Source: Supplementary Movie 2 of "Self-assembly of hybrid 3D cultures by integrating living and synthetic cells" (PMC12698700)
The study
The authors mix human pancreatic cancer cells (Panc-1 line) with several kinds of synthetic cell on low-adhesion surfaces, where the cancer cells aggregate into tumoroids, and study how the living and synthetic parts interact. One kind of synthetic cell is the droplet-supported lipid bilayer (DSLB): a silicone oil droplet covered by a laterally mobile lipid membrane, with a stiffness of about 1 kPa, comparable to natural cells.

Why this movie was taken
It follows DSLBs that are already inside a tumoroid. Left: bright-field live imaging of a free-floating Panc-1 tumoroid containing DSLBs; there is no fluorescent marker. Right: the manually segmented outline of one representative DSLB, drawn in black on white. The other objects in the left panel are not labelled. The printed clock runs from 0 to 40 h over 41 frames (about 1 h per frame, inferred from the clock). Scale bar 30 µm.

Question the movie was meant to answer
How do the shape and roundness of a synthetic cell behave over time while it sits inside a living tumoroid?

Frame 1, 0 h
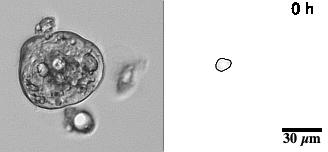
The tumoroid is a living aggregate of Panc-1 cells with passive synthetic cells built into it. On a low-adhesion surface the cancer cells cannot spread, so they hold on to one another, and adhesion and actomyosin contraction probably keep the tissue compact. Panc-1 cells express little E-cadherin and form few adherens junctions [PMC6659675], so other adhesion molecules may matter here. A DSLB has no motor or cytoskeleton of its own: interfacial tension should favour a round droplet, while neighbouring cells can push, pull or squeeze it. Cell-sized oil droplets report stresses of roughly 0.5 kPa in mesenchymal cell aggregates [PMC5607343], so a 1 kPa body could be visibly deformed.

At 0 h the tumoroid is already compacted, about 60 µm across, with a smooth margin. The segmented DSLB aligns with the bright, refractile body near its centre. The tracing is elongated, about 12 by 9 µm, but the body's dark optical rim is nearly round, so an uneven load is not established. Other round inclusions could be DSLBs, vacuoles or dying cells. A small cell cluster or debris clings to the margin, and other bodies lie just outside.

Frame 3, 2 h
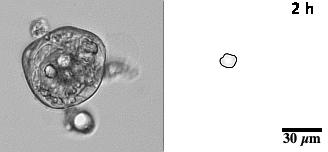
The tumoroid is turning slowly and shifting, carrying its synthetic cells with it. Its inclusions and marginal cluster swing about 18° anticlockwise in two hours, and the whole aggregate moves about 5 µm. The droplet-like body just below has not moved, which argues against stage drift. Cell crawling or contractility could drive this, as could passive rolling of a free-floating aggregate; these frames cannot separate them.

The DSLB's displacement of about 5 µm is almost all that shared motion: it moves little more than 1 µm relative to the surrounding tissue, so it is held in place rather than migrating. Its outline moves with the refractile central body, which supports the earlier match. The outline is more compact at 1 h and wider again at 2 h, while the body's rim stays nearly round. In the companion movie some DSLB bodies or clumps away from any cell also look angular, so a cornered outline need not mean that cells are loading it. The differences are about 1 µm, close to tracing error, and no roundness trend is established.

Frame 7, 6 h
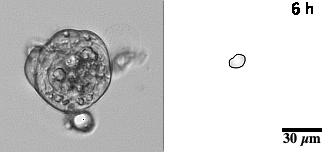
The tumoroid keeps turning, but no longer as a rigid body. Its outer tissue travels roughly 17° further anticlockwise, while the paired inclusions on the opposite side of the DSLB come closer to it (from about 21 to 14 µm) and swing slightly the other way. Out-of-plane rolling, neighbour exchange or both could do this; the other inclusion beside the DSLB dims and the cluster fades behind the margin, which favours some rolling.

Between 5 and 6 h most of the aggregate shifts by about 5 µm past the stationary outside droplet, and a shoulder on the trailing side becomes a distinct, creased lobe. This is probably a peripheral cell or two bulging or rolling into view.

The DSLB's outline is angular at 3 h, nearly round at 4 h, and at 6 h elongated about 1.4 to 1 towards the approaching inclusions. Crowding by these neighbours could squeeze it. The refractile body changes less, however: its dark rim stays within about 1.1 to 1 at 6 h. Overlap with neighbouring bright material is therefore at least as likely as a strong deformation.

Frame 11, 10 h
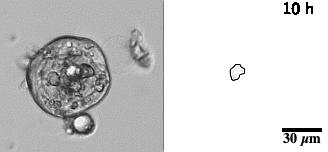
The tumoroid is rounding up again. The creased lobe is still distinct at 7 h, flattens to a shoulder by 8 h and is nearly gone by 9 h, leaving a smooth margin at 10 h. Cell adhesion and cortical contraction probably drew the peripheral cells back in, although rolling could also have hidden the lobe. The loose body beside the tumoroid separates at 9 h and has drifted off by 10 h.

Inside, the parts do not turn together: the DSLB's paired neighbours swing clockwise and end as a dark, half-round body pressed close beside it, while the DSLB sinks about 5-6 µm deeper between 8 and 10 h.

The outline reaches its longest form yet at 7 h (about 14.5 by 10 µm), then is shorter at 8 h, round at 9 h and notched at 10 h. The 7 h tracing encloses two bright patches split by a dark line, and its area is about 40% larger than at 8 h, too much to be shape alone if the volume is constant. A second bright lobe stays between the DSLB and its neighbour through 10 h, when the notch borders dark tissue but the rim shows none. Contact with the neighbour is clear; squeezing is possible, but overlap probably explains much of these shapes.

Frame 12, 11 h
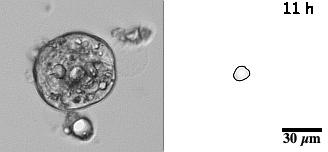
The DSLB's surroundings rearrange, and its outline is compact again. The notch traced at 10 h is gone, leaving a rounded outline of about 12 by 10 µm. Release of a local squeeze followed by recovery under interfacial tension would do this. However, the inclusion itself changes from an intensely bright patch with a second lobe beside it to a fuller, half-bright, half-grey disc, and the dark half-round neighbour becomes a paler oval. The optical plane or the overlap has therefore changed, so recovery of the droplet cannot be separated from a clearer view of it. The DSLB also moves about 5 µm beyond what the tumoroid's motion explains, so the interior is rearranging or rolling.

Inclusions all around the aggregate now turn together, about 7-8° clockwise, opposite to the early rotation. The tumoroid, its margin rounder still, moves about 5 µm farther from the outside droplet, with material still bridging the gap, perhaps an adherent cell or debris. The droplet itself shifts about 3 µm, so it no longer serves as a fixed reference. Passive drift or cell traction could separate them.

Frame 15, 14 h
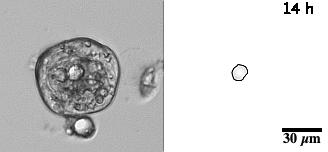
The DSLB is being jostled past a neighbouring inclusion. At 12 h it shifts about 7 µm within the tumoroid and its outline turns angular. By 13 h it has moved back as far toward its earlier depth, its centre only about 9 µm from that inclusion, so the two are pressed together or overlap, and both look narrowed along the line joining them. A small bright lens between them at this moment shows how two refractile bodies in contact can distort each other's image. At 14 h they draw apart, and the DSLB is a bright disc with a slightly elongated outline, about 12.5 by 10.5 µm. Neighbouring cells probably move it, and rolling could add apparent displacement; because the outline varies by only about 1 µm, shape recovery is suggested, not shown.

Marginal inclusions continue clockwise by about 9°, mostly between 12 and 13 h, so the turn does not explain the DSLB's out-and-back excursion. The tumoroid, its margin slightly more faceted, closes the gap to the outside droplet by 12 h and stays against it. The separation was therefore transient; the bridging material may have tethered them, though drift could also close the gap.

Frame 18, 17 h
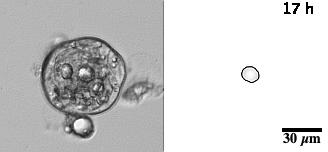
The tumoroid mostly holds still, then turns and moves, while the DSLB shifts among its neighbours with little change of shape. Until 16 h the aggregate barely moves and its margin becomes more faceted. Over the next hour marginal inclusions swing clockwise by roughly 12°, the margin rounds, and the tumoroid moves about 3-4 µm, sliding or rolling against the almost stationary outside droplet. A loose body had reached its leading margin by 16 h, then shifted outward as the tumoroid advanced. Contact may have pushed or pulled the aggregate, but passive drift is equally possible.

The DSLB and its neighbour are closest at 16 h, then separate by about 3 µm as the line between them turns about 18-20° clockwise, somewhat more than the margin. A dark body emerging below the DSLB also becomes compact and bright, so the interior is rearranging, rolling or both. The DSLB's outline is blunt-cornered at 15 h, broader at 16 h and a smooth, mild oval at 17 h, but its optical rim stays close to round throughout. Oil keeps its volume, so the small widening probably reflects focus, flattening or tracing.

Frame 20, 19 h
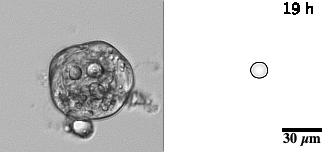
The DSLB moves about 6 µm toward the tumoroid's margin relative to the aggregate, so its setting still yields. During the first hour its neighbouring inclusion shifts with it as marginal inclusions turn about 7° clockwise. In the second, mainly the DSLB moves, and the line joining the two swings about 16° anticlockwise while the margin turns back by only about 3°. Rigid in-plane rotation therefore cannot explain it. Cell rearrangement could, but a ringed body appearing below the DSLB while the bright body beside it fades also suggests rolling.

The DSLB outline is blunt-cornered at 18 h, then smooth and nearly round, about 13 by 12 µm, at 19 h. Its optical rim is nearly round at both times, so this difference of about 1 µm could come from tracing as easily as from squeezing and recovery.

The tumoroid advances about 6-7 µm, partly overlapping the outside droplet. It reaches the loose body by 18 h and then carries or pushes it along. A shallow dent at its margin probably reflects uneven cortical tension or peripheral cells shifting.

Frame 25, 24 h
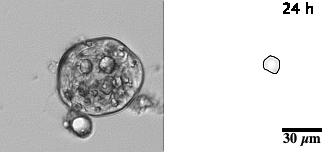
The DSLB's surroundings largely hold their arrangement. It and its neighbouring inclusion stay about 15-16 µm apart with little turn between them and mostly travel with the tumoroid, unlike during the previous excursions, although the DSLB edges roughly 2 µm closer to the margin. Even so, its nearly round outline becomes angular at 20 h, with a corner toward the tissue below that also shows in bright field. It is compact at 21 h, close to round at 22 h, then angular again, ending slightly elongated with a lower corner at 24 h. Repeated corners on this side could reflect uneven contact with the tissue there. The departures are small, however: the outline stays within about 1.15 to 1 and the optical rim is rounder still, so tilt and tracing remain enough to account for most of them.

That tissue changes most: the ringed body fades by 22 h and other refractile bodies appear, through rearrangement, rolling or focus. Marginal inclusions show no strong common turn.

The tumoroid creeps until 23 h, then moves about 5-6 µm in an hour. It pulls partly off the outside droplet, leaving dark material between them, perhaps an adhesive link, while its dent smooths out.

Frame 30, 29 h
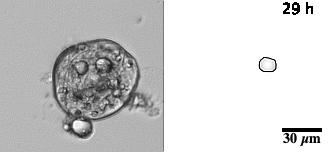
The DSLB keeps a nearly round form and a settled place among its neighbours. The corner toward the tissue below is gone by 25 h, and the outline is then a smooth, mild oval through 27 h, a little rounder at 28 h, and about 13 by 11 µm with flattened upper and lower sides at 29 h. If those cells yielded, interfacial tension would smooth the droplet in this way, but the flattening is near tracing error. The DSLB stays about 16-17 µm from its neighbouring inclusion, and marginal inclusions turn by no more than about 4° in any hour. The tissue below keeps changing: a dark ringed body stands out at 28 h and gives way to a dark band by 29 h. Cells rearranging there could press on the DSLB, though a focus change could alter both, so local loading stays a possibility without added proof.

The tumoroid rocks by about 2-4 µm and settles against or over the nearly stationary outside droplet, closing the 24 h gap. Its upper margin becomes more faceted, perhaps through uneven cortical tension.

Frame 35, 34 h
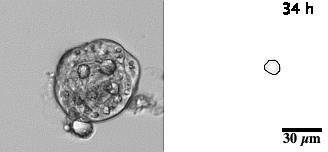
The DSLB creeps toward the tumoroid's margin even though little else moves. The distance has shrunk by about 4 µm since 19 h, while its neighbouring inclusion has kept its depth, and the gap between them has widened from about 15 to 18 µm. Passive oil cannot migrate, so slow cell rearrangement probably carries it, although slow tilting could also shift its projection.

The flattening at 29 h is gone by 30 h. The outline turns slightly angular at 31 h, and at 32 h it is drawn into a small notched bump toward the neighbouring inclusion. It is nearly round at 33 h and blunt-cornered at 34 h. From 31 h a thin line joins the upper sides of the DSLB and that inclusion. It could be a cell border under tension pulling on the droplet, but the optical rim shows no matching bump, so cell material included in the tracing is the likelier source. The inclusion narrows into an upright oval, so it may itself be deformable, or it may have rolled.

The tumoroid hardly moves, and stays against the outside droplet. By 34 h a peripheral cell or two form a clearer shoulder beside a shallow dent, probably through uneven cortical tension.

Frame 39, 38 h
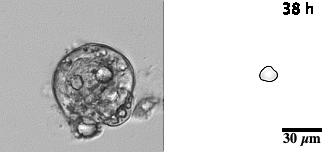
The tumoroid's outer tissue rearranges abruptly after a quiet period. Its margin keeps the shoulder until 37 h. By 38 h the shoulder is gone, the upper margin is smoothly round, and a creased lobe lined with small round bodies bulges beside the outside droplet. Peripheral cells may have shifted there, or the aggregate may have rolled; so much of the interior pattern changes within this hour that rolling is likely to contribute. The tumoroid also moves about 5 µm, and the droplet, long nearly stationary, shifts 4-5 µm toward the lobe, as if dragged by contact.

At 37 h the DSLB moves about 3 µm toward the margin beyond the tumoroid's own small shift, widening the gap to its neighbour from about 19 to 22 µm, then lies deeper again at 38 h. The line between them hardly turns in the last hour, arguing against a large in-plane turn.

The outline is nearly round at 35 h, angular at 36 h, rounded with one flattened side at 37 h, and broad with a blunt peak at 38 h. The body's rim looks rounder than the tracing at 36 and 38 h, though at 38 h it shares some of the blunt form, so a modest real deformation is possible.

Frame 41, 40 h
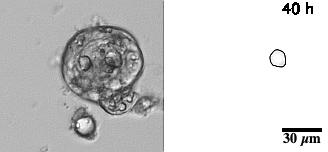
The tumoroid breaks free of the outside droplet, so their long contact was reversible. After little movement until 39 h, it moves about 14 µm within an hour, while the droplet shifts only about 3 µm and keeps a cap of dark material, perhaps a torn adhesion or debris. Traction or drift could have parted them. The creased lobe stays beside the loose body and now protrudes on a clear neck, perhaps held by that contact while the main mass moves and turns about 8-10° clockwise.

The DSLB travels with the tumoroid, still about 21 µm from its neighbouring inclusion. Its outline is a broad, blunt oval at 39 h and slightly upright and blunt-cornered at 40 h. At 39 h the bright-field rim shows the same broad, flattened form, so this is one of the better-supported departures from round, although mild. By 40 h the DSLB is dimmer and a ringed body overlaps it, so the final change could be a shift in local load or a new projection. Over 40 h its shape fluctuates around nearly round, with no clear lasting deformation.

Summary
Panc-1 cells probably hold the tumoroid compact through adhesion and contractility. The embedded DSLB has no motor, so surrounding cells can move or squeeze it while interfacial tension favours a round droplet. The tumoroid turned about 35° anticlockwise through about 6 h, while a peripheral lobe formed and was smoothed away by 10 h. It then turned back by about as much in clockwise bursts between 10 and 18 h. Inside, the DSLB shifted several micrometres relative to the aggregate (8-14 h and 17-19 h), through cell rearrangement, rolling or both, then crept about 4 µm nearer the margin by 34 h while its neighbour kept its depth. Its outline was most elongated or notched at 6-8 and 10 h, amid crowding and overlap with another inclusion; after 11 h it never exceeded about 1.2 to 1. Peripheral tissue rearranged or rolled into view at 38 h as a creased lobe, and the tumoroid left the outside droplet by 40 h. The DSLB was still inside, its shape near round.

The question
The movie answers this partly. The traced outline fluctuates around nearly round for 40 h, without lasting deformation. Its largest swings are early: 1.4 to 1 at 6-7 h, round at 9 h, notched at 10 h, rounded at 11 h. From 11 h its length-to-width ratio averages about 1.1, against 1.2 before. The traced area also rises by about 20%, but the dark optical rim shows no such growth, so the early tracings probably followed the bright core and part of the apparent rounding may be a clearer view. The rim is generally rounder than the tracing (about 1.1 to 1 or less in most frames) and lacks the 10 h notch and the 32 h bump. From 11 h, rim and tracing share small shape features, as in the broad form at 39 h, so modest real fluctuations are likely. Reversible loading by neighbours fits, but is not proved. In the companion movie, single convex DSLBs away from cells are mostly near round (median about 1.1 to 1, a quarter above 1.2), and one angular body or clump persists for about 12 h, so an angular outline alone does not require cell forces. Only one DSLB is traced, in one projection, hourly, and forces are not measured.

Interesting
First, the tumoroid's turning reverses, from anticlockwise (0-6 h) to clockwise (10-18 h), and nearly cancels. This could reflect collective crawling or passive rolling; the reversal is fairly certain, its cause unknown. Three-dimensional tracking of labelled nuclei, with and without myosin or Arp2/3 inhibition and beside inert beads, would separate them.

Second, the DSLB moves from near the centre toward the margin and away from an adjacent inclusion, probably the same one throughout: their gap is about 13 µm at 0 h, 9 µm at 13 h and 21 µm at 38-40 h. Cells may expel or intercalate around it, or tilt may change the projection. I am fairly sure of the separation, but unsure of its cause. Light-sheet imaging with membrane labels would show which.

Third, a creased lobe carrying small round bodies appears at 38 h and stands on a neck by 40 h. It could be budding, shedding of dying cells, or tissue held by the loose body. The lobe is clear, its meaning speculative. A caspase reporter and a membrane label would test this with longer imaging; E-cadherin is a poor marker here because Panc-1 cells express little [PMC6659675].

